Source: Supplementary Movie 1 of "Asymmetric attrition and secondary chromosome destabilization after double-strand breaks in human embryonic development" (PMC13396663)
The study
The authors inject Cas9 protein with a guide RNA into donated, thawed human zygotes (two-pronuclear stage, day 1) to cut a chosen chromosome site, then follow what happens to the chromosomes by live imaging and by karyotyping single cells.

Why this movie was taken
It follows one injected embryo, described as first mitosis until the two-cell stage. The guide appears to be the one against the short arm of chromosome X; the text does not state this embryo by embryo. Red is a live DNA dye (SPY650 in the main text; methods also list SPY555). Single panel, light-sheet microscopy, maximum projection of 2 µm steps over 200 µm. The printed clock runs from 0 to 48 h over 193 frames, about 15 min apart; zero is the recording start, not injection. That is long for the described stage, so the exact match is slightly unsure. The paper says cumulus cells around embryos were overly bright and some were digitally removed. No scale bar visible.

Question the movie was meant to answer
How does the embryo's DNA behave through division and afterwards, when a chromosome has been targeted for cutting?

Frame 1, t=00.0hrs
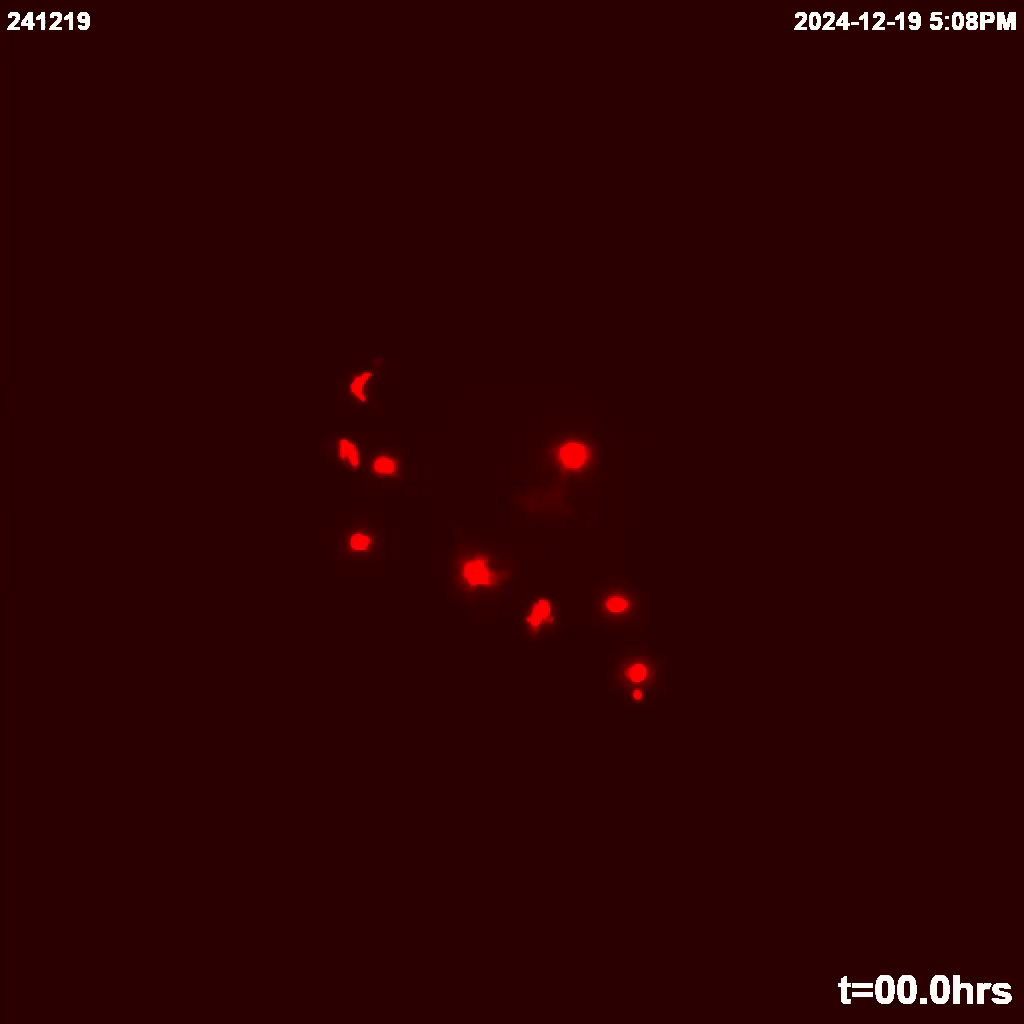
The system is a human zygote: one large cell inside a glycoprotein shell, the zona pellucida, with polar bodies left from meiosis and, often, a few maternal cumulus cells still attached outside. Egg and sperm genomes normally replicate in separate pronuclei. At first mitosis the envelopes break down, the spindle gathers both chromosome sets, and each daughter cell should receive a full copy. Cas9, guided probably to the short arm of X, cuts both DNA strands. An unrepaired cut leaves an arm fragment without a centromere, which spindle microtubules cannot pull properly, so it may lag, be lost or form a micronucleus. The dye stains all DNA, so it cannot identify the X or show the cut itself.

At the start, the zygote's own chromatin is probably the faint, diffuse patch near the middle, too dim to tell pronuclei from condensing chromosomes. The compact, bright bodies, several strung along an arc as if on the zona, are most likely cumulus nuclei; crescent and fragmented shapes suggest some are dying. The large round body beside the faint patch could be a polar body or a cumulus nucleus overlying it in projection. None of these bright fragments should be read as Cas9 damage, and no division is visible yet.

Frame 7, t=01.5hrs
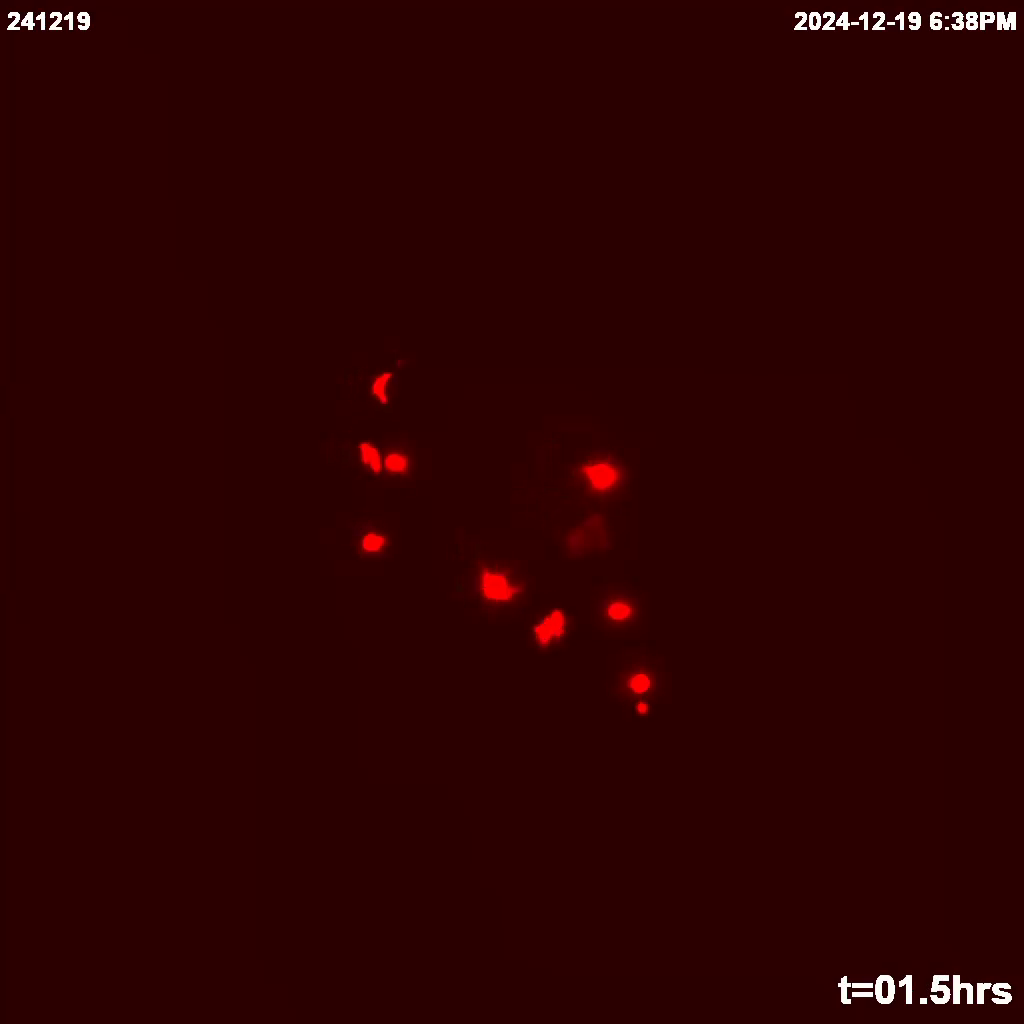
The zygote still shows no division: its DNA stays in one connected patch, with no metaphase plate and no separating sets. That patch becomes somewhat brighter and better outlined over the 1.5 h, going from a flat smear to a lobed, roughly triangular shape. Two pronuclei lying against each other and partly overlapping would fit, as would early chromosome condensation. Slow dye uptake could also explain the brightening, so this is not proof of mitotic entry.

The embryo is probably rolling slowly. The bright nuclei around it shift in a broadly shared direction but by unequal amounts, and two neighbours draw together, as bodies at different depths would in projection. The faint patch travels farthest, so the chromatin may also be moving within the cytoplasm, although depth alone could account for this. The large round body turning angular may likewise be a change of viewing angle. No fragment visibly leaves the faint chromatin.

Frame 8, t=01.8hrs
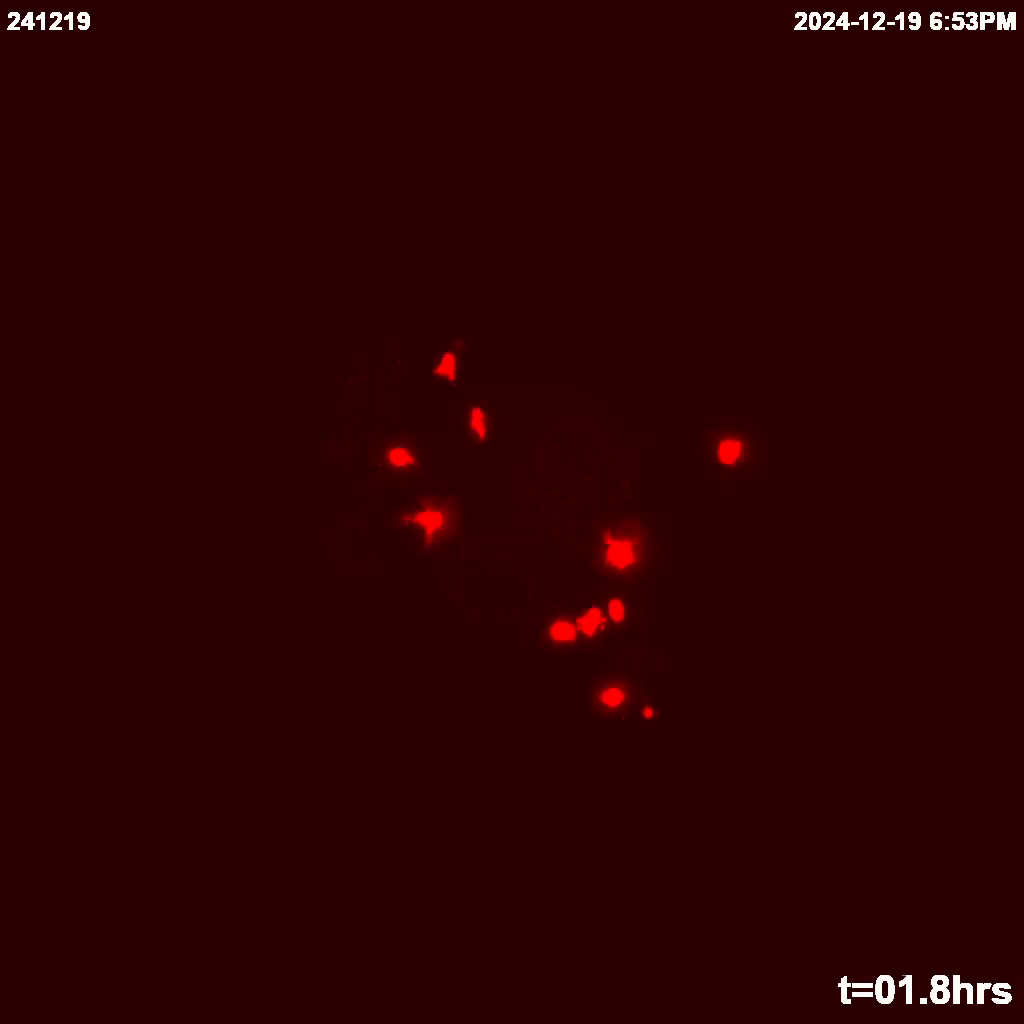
The embryo, or the cumulus cells around it, has abruptly shifted in 15 min, far more than in the previous 1.5 h, so "rolling slowly" no longer fits. The crescent-shaped and elongated nuclei probably swing inward while others cluster or stand apart. Unequal displacements fit a turning sphere with nuclei on near and far faces, though cells loosely attached to the zona could also slide. Eleven bright bodies are now separable instead of ten, probably because one had been hidden behind another; this is not evidence of a division.

The zygote's faint chromatin is no longer distinct. A dim haze beside the spiky bright body near its former place suggests that it lies behind that body in projection. Rapid condensation after pronuclear envelope breakdown is an alternative, but such a large jump in brightness makes it less likely. No metaphase plate or paired daughter sets can be identified, and the spikes on bright nuclei more likely reflect dying or irregular cumulus cells than chromosome fragments.

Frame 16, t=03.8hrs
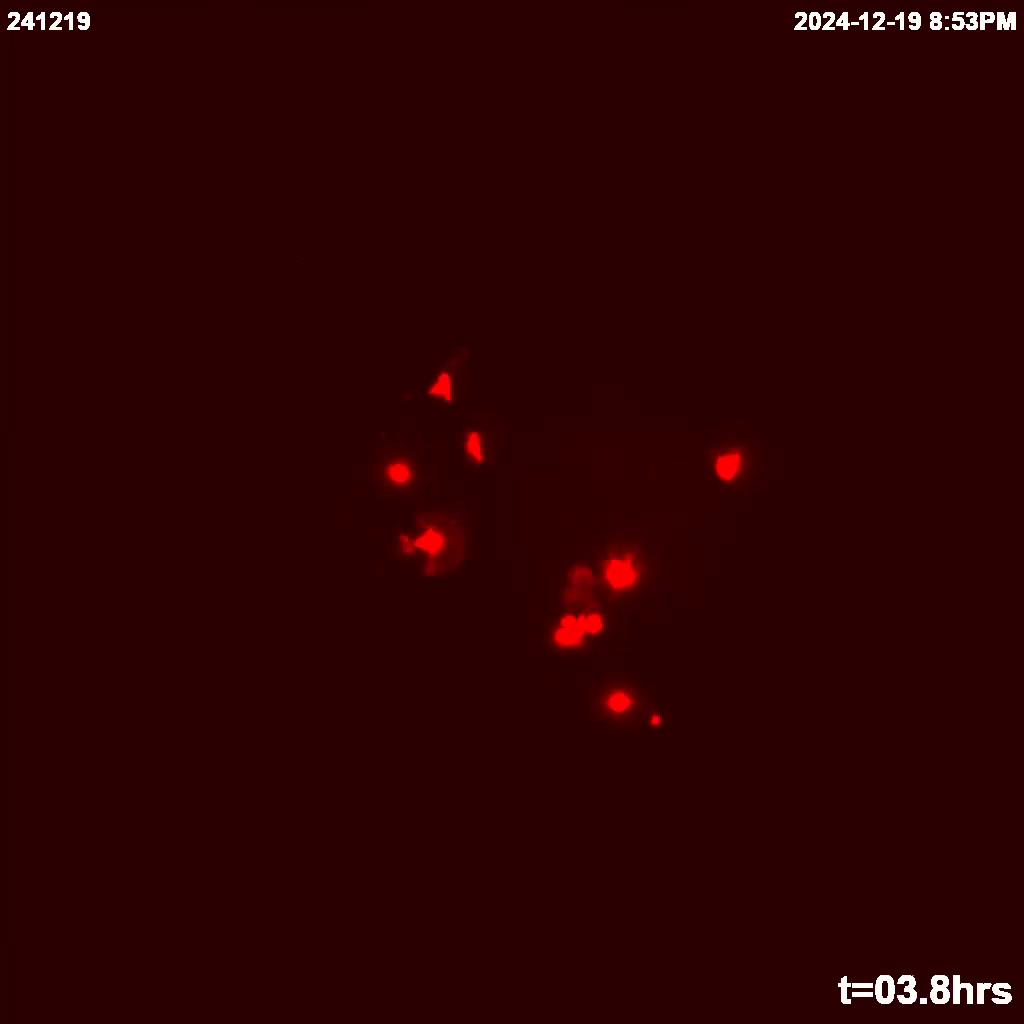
The zygote still shows no division. The embryo or its attached cells now only drift slowly, so the abrupt shift at 1.8 h was a brief event. The faint chromatin comes out beside the spiky bright body from about 2.5 h, which supports the earlier reading that it was hidden behind that body rather than rapidly condensed. It first looks like one round, dim body, then from 3.5 h like two touching lobes. Two pronuclei would fit, but each lobe is no wider than the neighbouring bright nuclei, small for human pronuclei, so my earlier assignment to the zygote is less secure; dim polar-body or cumulus DNA is possible. Anaphase is unlikely, because no compact plate precedes the lobes.

Three bright nuclei gradually close into a cluster, through cell movement or overlap in depth. Around another, a broad haze becomes prominent at 3.8 h, perhaps a dying cumulus cell taking up or leaking stained material. Neither change demonstrates Cas9 damage.

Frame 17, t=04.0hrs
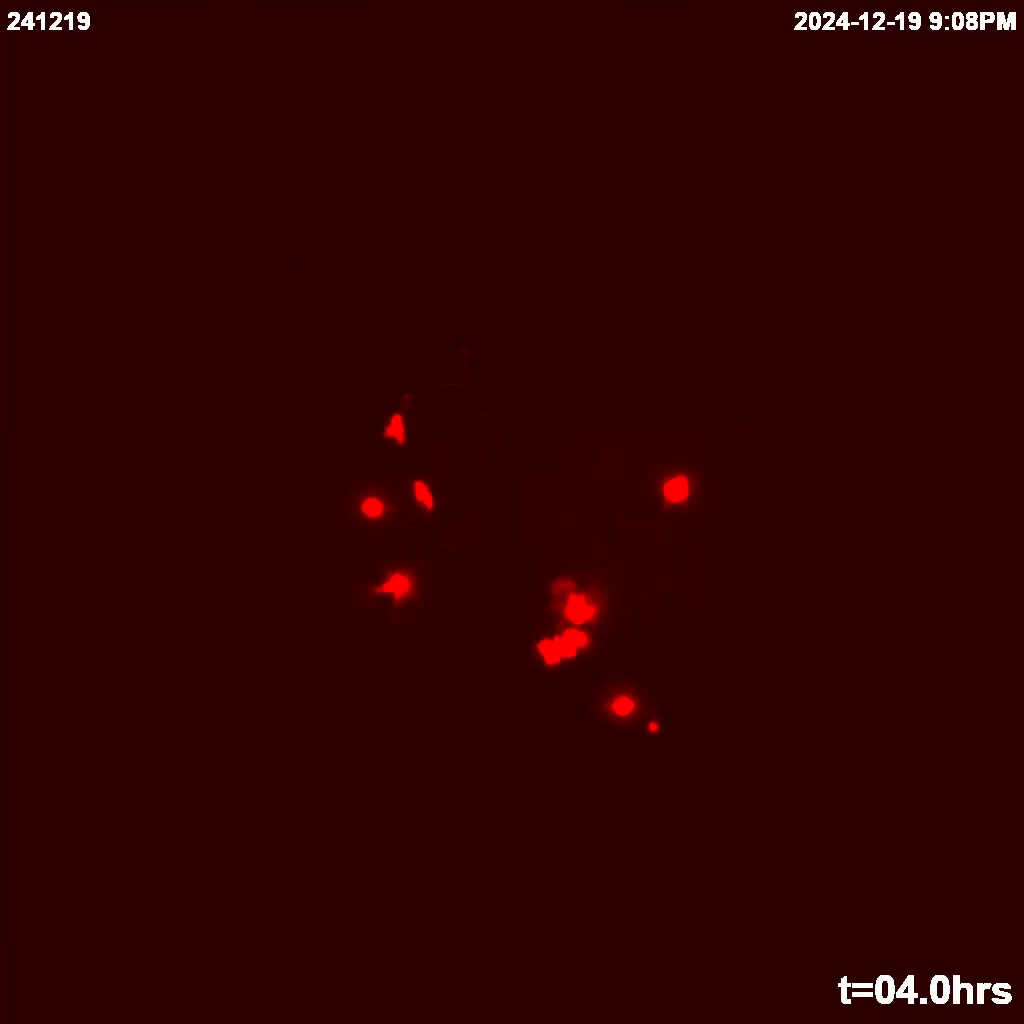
The embryo shows no sign of division here; it, or its attached cells, have lurched again within 15 min, so the slow drift after 1.8 h did not mean it had settled. Most of the bright nuclei move in the same direction but by graded amounts: the outer ones travel far, the three-nucleus cluster less than half as much, and the lowest nucleus and its small companion hardly at all. This fits rolling with some nuclei near the resting side, though loosely attached cells left behind would look similar.

The faint two-lobed chromatin moves about as little as the cluster while the spiky nucleus slides across it, leaving one dim lobe exposed. The faint DNA and the spiky nucleus therefore probably belong to separate structures at different depths. The lost lobe is most simply hidden, not condensed or fragmented.

The broad haze around the other irregular nucleus has largely gone, so my suggestion of dye leaking from a dying cell is now weak; a passing focus or motion effect is likelier.

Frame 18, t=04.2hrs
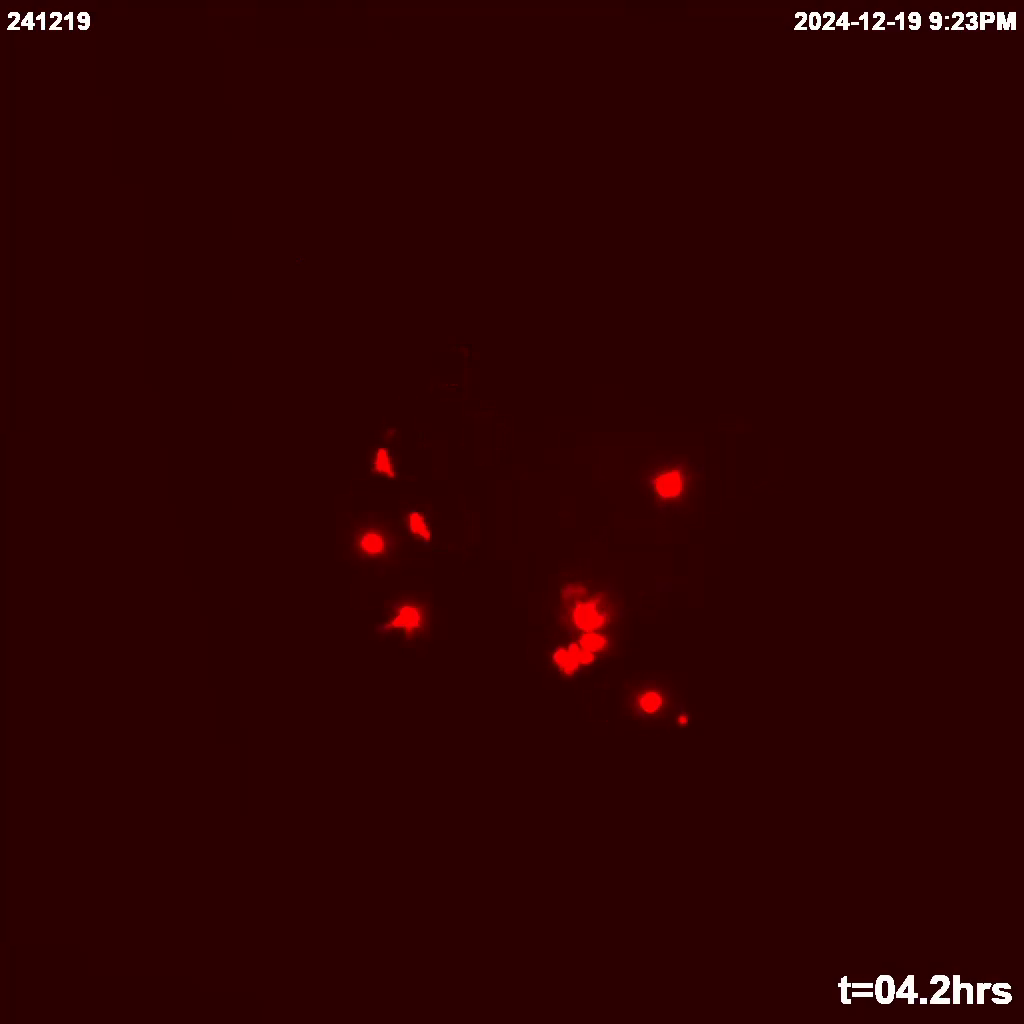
The embryo is still turning, now mostly as one unit and without dividing. The nuclei along one side sweep past the zygote's region toward the lower pair. That pair moves sideways, the far isolated nucleus rises slightly, and bodies nearer the middle move least. Together this is a turn of roughly 8° about an axis close to the line of sight. Such a shared rotation favours cumulus nuclei fixed to a common surface, probably the zona, over cells sliding independently; what drives the turn, perhaps fluid movement or settling, is not visible.

The faint chromatin now travels with the spiky nucleus. This weakens my 4.0 h inference that they sit in separate structures, although a turn about this axis hardly separates depths. A hint of its second lobe reappears, supporting concealment rather than DNA loss. One nucleus of the three-nucleus cluster stands slightly apart, consistent with overlap in projection. The faint DNA forms neither a plate nor separating sets, so nothing here reports on the cut chromosome.

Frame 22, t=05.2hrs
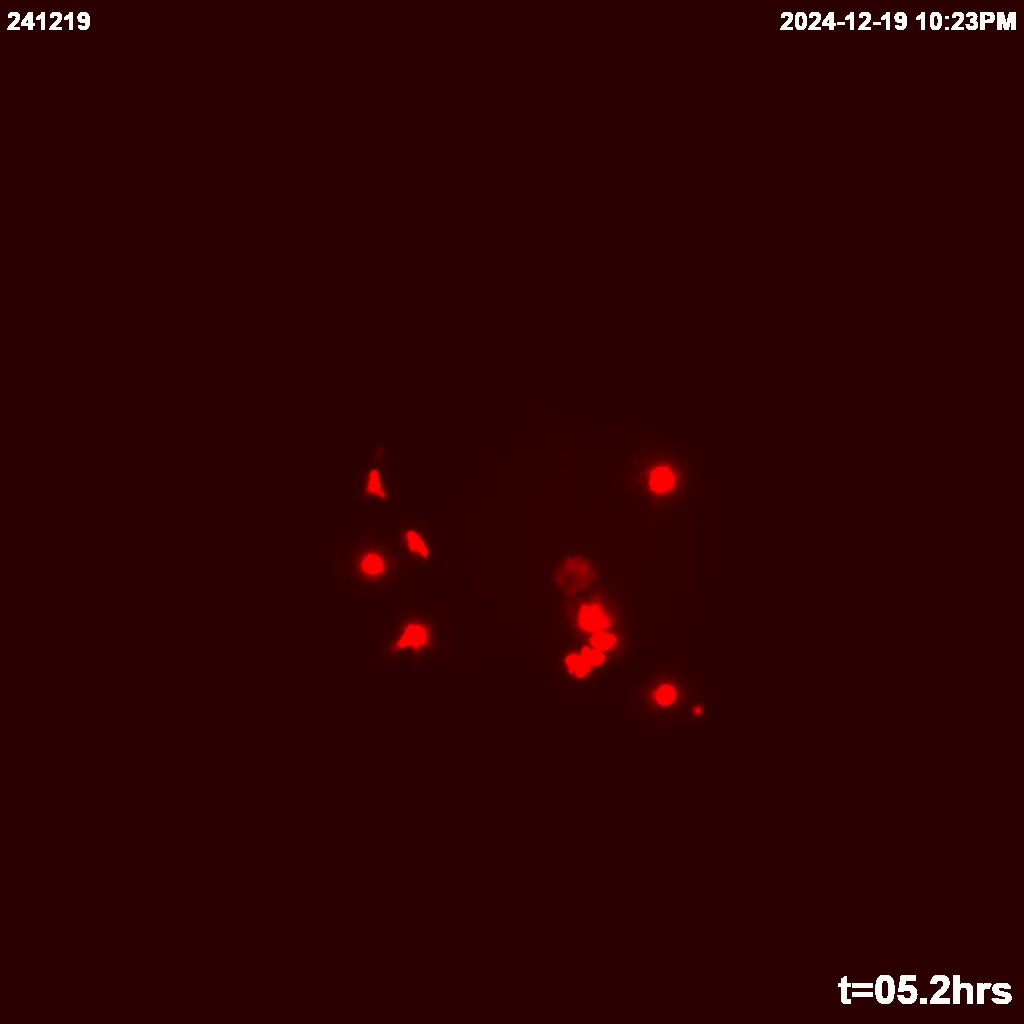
The zygote's own chromatin is probably moving within the cytoplasm. The faint DNA slides steadily out from beside the spiky nucleus toward the embryo's middle, while the surrounding nuclei turn together by roughly 6°, mostly in one step between 4.8 and 5.0 h. The difference in timing, with the spiky nucleus and its neighbours keeping much the same arrangement, makes embryo rotation alone a poor explanation. Transport by the cytoskeleton, which positions pronuclei in other zygotes, is possible, though the frames do not show it.

The chromatin changes from an uneven, elongated patch to a rounder body with a dim interior. It is now wider than the bright nuclei, which weakens my 3.8 h size objection to zygotic DNA. A pronucleus with DNA-poor nucleolar precursor bodies would fit; so would a prometaphase ring of chromosomes. Still, uncovering and a changed viewing angle may explain part of the new shape. No compact plate or separating sets appear, so mitosis is unproven and the cut's fate unknown.

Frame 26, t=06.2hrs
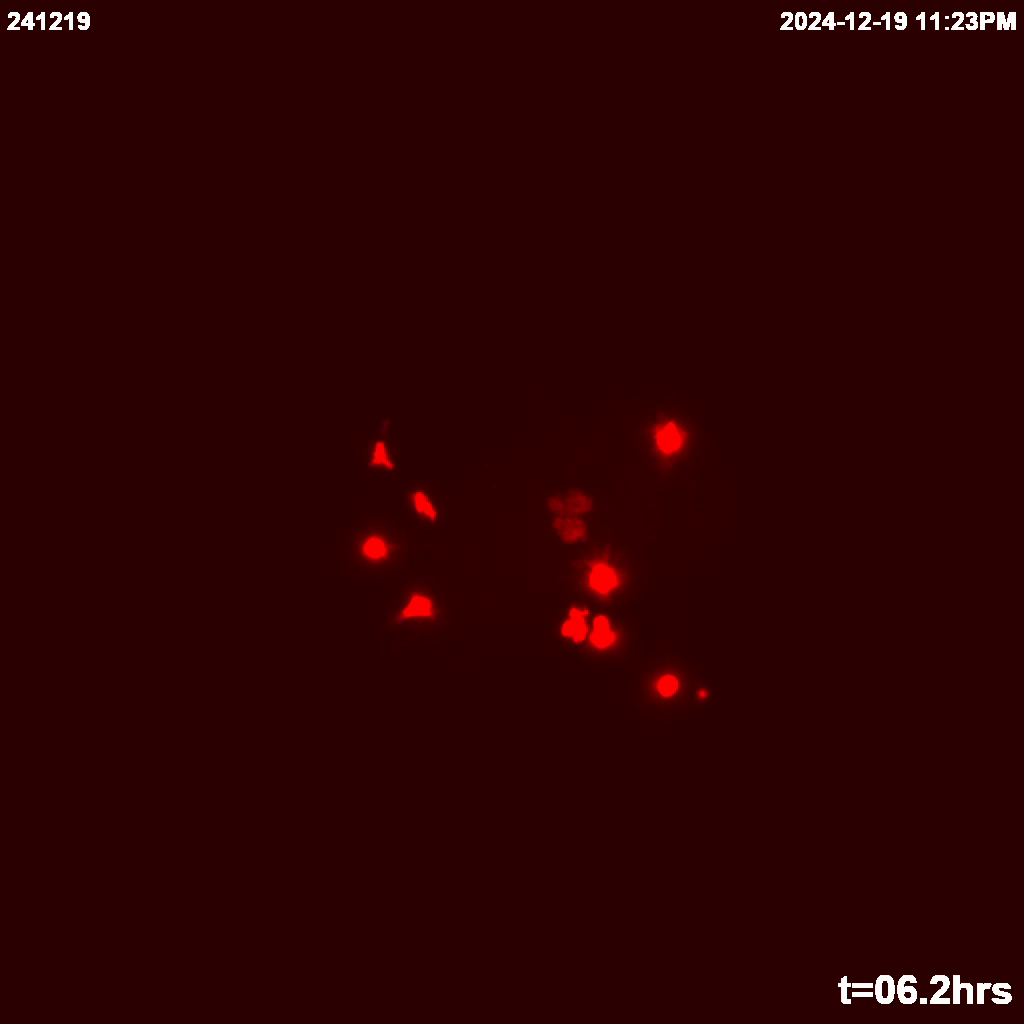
The zygote still appears to be before division, and its chromatin now looks more like two pronuclei lying against each other. The rounded, dim-centred body lengthens by 5.8 h and then resolves into a broader upper part, itself lobed, and a smaller lower part divided by a dim gap. It stays faint, with no clear condensation and no metaphase plate beforehand, so anaphase is unlikely. This weakens the prometaphase-ring alternative from 5.2 h. A changing view could be uncovering two overlapping pronuclei, with dim spots perhaps marking nucleolar precursor bodies. One irregular or fragmented nucleus remains possible, and the lobes are not evidence of Cas9 damage.

The chromatin advances steadily throughout the hour, whereas most surrounding nuclei shift mainly after 5.8 h and by less. That again favours movement within the cytoplasm on top of a slow roll, although depth may contribute. The bright cluster opens as its nuclei change relative positions, fitting a new viewing angle or loosely attached cumulus cells sliding.

